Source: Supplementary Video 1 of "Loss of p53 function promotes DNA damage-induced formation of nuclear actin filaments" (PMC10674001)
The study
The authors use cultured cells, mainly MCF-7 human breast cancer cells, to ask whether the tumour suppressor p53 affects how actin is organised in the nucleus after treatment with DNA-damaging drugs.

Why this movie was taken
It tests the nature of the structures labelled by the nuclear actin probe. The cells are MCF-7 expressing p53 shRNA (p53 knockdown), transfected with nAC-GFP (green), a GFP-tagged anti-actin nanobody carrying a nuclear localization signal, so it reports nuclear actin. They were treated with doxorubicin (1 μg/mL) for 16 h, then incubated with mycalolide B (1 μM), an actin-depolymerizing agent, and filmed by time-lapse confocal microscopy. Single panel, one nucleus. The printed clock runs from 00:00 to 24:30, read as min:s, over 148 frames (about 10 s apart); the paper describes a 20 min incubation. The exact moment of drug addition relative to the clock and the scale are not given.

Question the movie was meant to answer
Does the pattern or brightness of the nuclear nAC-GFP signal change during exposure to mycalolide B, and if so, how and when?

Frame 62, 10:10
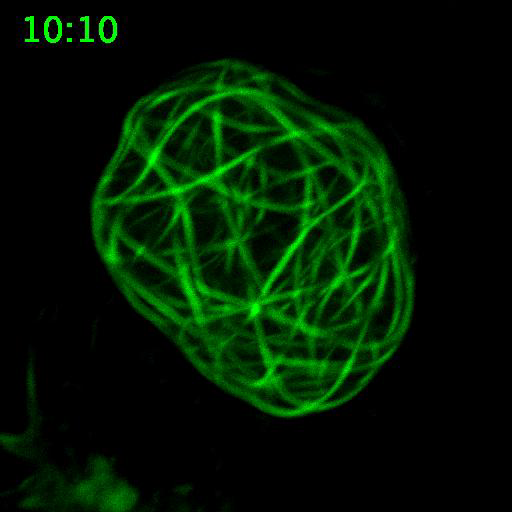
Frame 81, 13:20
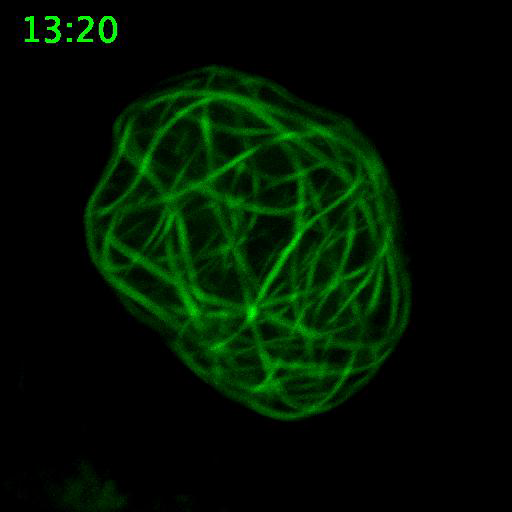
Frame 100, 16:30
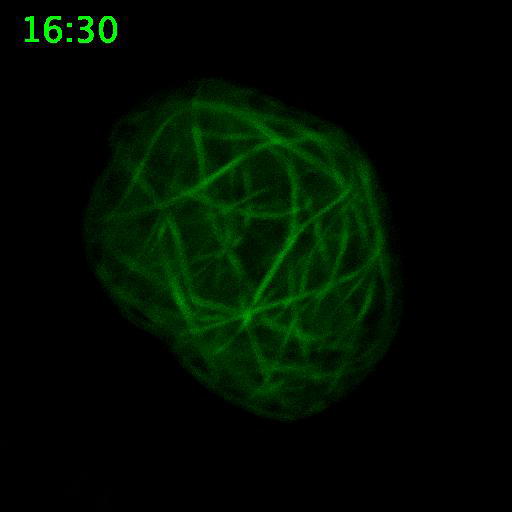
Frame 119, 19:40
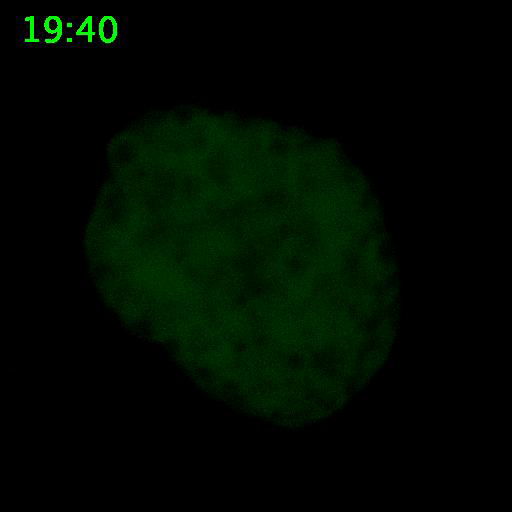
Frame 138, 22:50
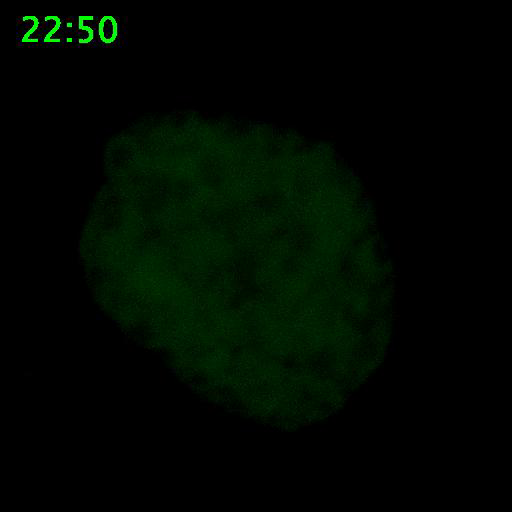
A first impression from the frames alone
The nucleus draws in at its rim as its actin cables dissolve, then nearly levels off. Seen: the nuclear section is nearly stable while the cables are intact. It then shrinks by about 15% in area (measured in the earlier notes, 10:10 to 19:40), mostly while the cables fade. The upper dome flattens most. Internal junctions stay narrow and keep their spacing while the rim approaches them. Inference: long cables bent along the envelope may have acted as stiff struts holding it out. Cytoplasmic actin is presumably hit by the same drug, so lost cell spreading and nuclear rounding is the main rival. Rounding would usually make the nucleus taller as its section narrows, whereas loss of internal support could reduce volume. One section cannot separate these.

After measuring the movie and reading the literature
Nucleus outline shrinks as drug dissolves actin
In the one cancer cell filmed, the visible outline of the nucleus shrank by about 13 to 18% while a drug dissolved the actin cables inside it; the cause was not tested, and ordinary rounding of the nucleus after the drug also removes actin outside it is more likely than the loss of internal struts.

The tests that would decide the cause could not be run: height, volume, cell outline, a lamin or DNA marker and a nucleus without cables are all missing. What follows concerns 1 of 1 nucleus.

Its outline does draw in. The section is stable within about half a percent from 2 to 11 minutes, then loses 13, 15 or 18% by 20 minutes at three edge thresholds and nearly levels off. The convex hull shrinks by 12.5%. The upper margin retreats most. Junction spacing holds to frame 92, but by frame 110 the outer junctions have moved in by about 4% while the central ones have not. So the claim that junctions keep their spacing is only partly right, and some inward movement is seen without relying on the edge.

The strut inference remains untested. In its favour, edge brightness fell before the outline in 23 of 29 sectors. Against it, sectors that lost their cables earlier did not retreat earlier (rho 0.01). At a low threshold the outline retreated least where edge brightness fell most, but this vanished at a high threshold, so it weakens local struts only slightly. A global prop was never tested.

Rounding is the simplest alternative. Actin signal outside the nucleus faded before most of the shrinkage, and faster than the nuclear signal, although this rests on faint patches and one brighter one that may belong to a neighbour. Acute latrunculin lowers cell and nuclear projected area together, and detached nuclei round within minutes at constant volume. A sister mycalolide rounds cells within about ten minutes. Rounding here is inferred, not shown.

Two measurement effects stay in play. The edge is drawn first by cables and later by diffuse probe. Swapping one for the other shifts area only 1-4%, but a continuous layer 8-12 px thick that excludes the probe would mimic the whole loss. Such exclusion is visible in spots; it does not explain the uneven retreat or the moving outer junctions. Focus is the other: a jump at frame 2 changed the pattern but not the area, and between frames 92 and 101 area fell 5-10%, depending on threshold, while the pattern persisted. Slow drift before that is not excluded.

The paper shows this nucleus in Fig. 1d, visibly smaller at 20 minutes, but reports only filament disappearance. Larger nuclei with nuclear F-actin are already in print. The change is real in this movie, its cause is open, and an ordinary explanation is more likely than a new one.

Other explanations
A. Internal cables as struts (about 10%). For: shrinkage overlaps cable loss, and edge brightness fell before the outline in 23 of 29 sectors. Against: sectors losing cables earlier did not retreat earlier (rho 0.01), and at the 15% threshold the outline retreated least where edge brightness was lost most (rho -0.39 to -0.53 over frames 92-110, circular-shift p 0.03-0.06). That last test is not robust: at the 30% threshold rho runs from -0.11 to -0.55, and at 50% from -0.20 to +0.19 with no support. No threshold gives significant support for local struts. A global prop is not tested at all.

B. Change of edge marker (about 20% as main cause, likely a partial contributor). For: cables trace the edge first, diffuse probe later, and the probe is excluded from dark round bodies along the margin. A continuous 8-12 px excluded layer would mimic the whole area loss, and the threshold dependence fits. Against as sole cause: the hull still shrinks 12.5%, which does not exclude a continuous layer; outer junctions move in 4%; and a uniform layer would not give 26 px at the top and 4 px at the left. Identity of the dark bodies as chromatin is a guess; Fig. 5c shows DAPI-bright clumps in an nAC nucleus.

C. Focus shift or drift (about 15%). Against: at frame 2 the plane jumps (correlation 0.88 with frame 62, but 0.65 and 0.56 with frames 3 and 5) with under 0.5% area change, while from frame 92 to 101 the pattern persists (0.89) as area falls 5-6% at the lower thresholds and 10% at the highest. For: similarity to frame 62 falls to 0.54 by frame 92, and a shift to a steeper level could give outer-weighted contraction and a softer edge. Only one such jump was available.

D. Display scaling or bleaching alone: rejected, because slow bleaching before frame 67 and after 119 gives little area change.

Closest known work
Nearest, PMC4177564 (opened): latrunculin-A in mesenchymal stem cells lowers cell and nuclear projected area together within 15-20 min; trypsin rounding conserves nuclear volume. Same: acute actin loss narrows the nucleus. Left as new: that a narrowing section is seen in one doxorubicin-treated, p53-depleted MCF-7 nucleus while it loses a cage of nuclear actin cables.

PMC9377710 (opened): nuclei in Xenopus extract are larger with F-actin and rounder with cytochalasin B; low cytochalasin preferentially removes rim actin. It cites Baarlink 2017 and Bohnsack 2006 (neither opened) for nuclear F-actin in expansion and mechanical integrity. Same idea as the strut reading. Differs: assembly in extract, not acute loss.

PMC6525181 (opened): mycalolide A disrupts cytoplasmic actin and rounds cells within about 10 min; nuclear size over that time not found in the passages read.

PMC5053997 (opened): compares circularity of nuclei with and without nuclear actin filaments; acute removal not found in the passages read.

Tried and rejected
The local-strut sector test first looked clearly negative, but repeating it at three thresholds showed that it holds only at the low ones, so it no longer carries the argument. A fixed absolute threshold merged cytoplasmic signal, so relative thresholds were used. A radial control between frames 32 and 62 was unusable (SD 14.6 px), probably because rays caught cytoplasmic signal, so area over those frames served as the stability check. Junction tracking after frame 110: cables too faint. One timing script failed and was rerun on the 29 of 36 sectors with a measurable change. Ten searches found no report of nuclear shrinkage on dissolving nuclear actin cables in damaged cells, in openly licensed text only.

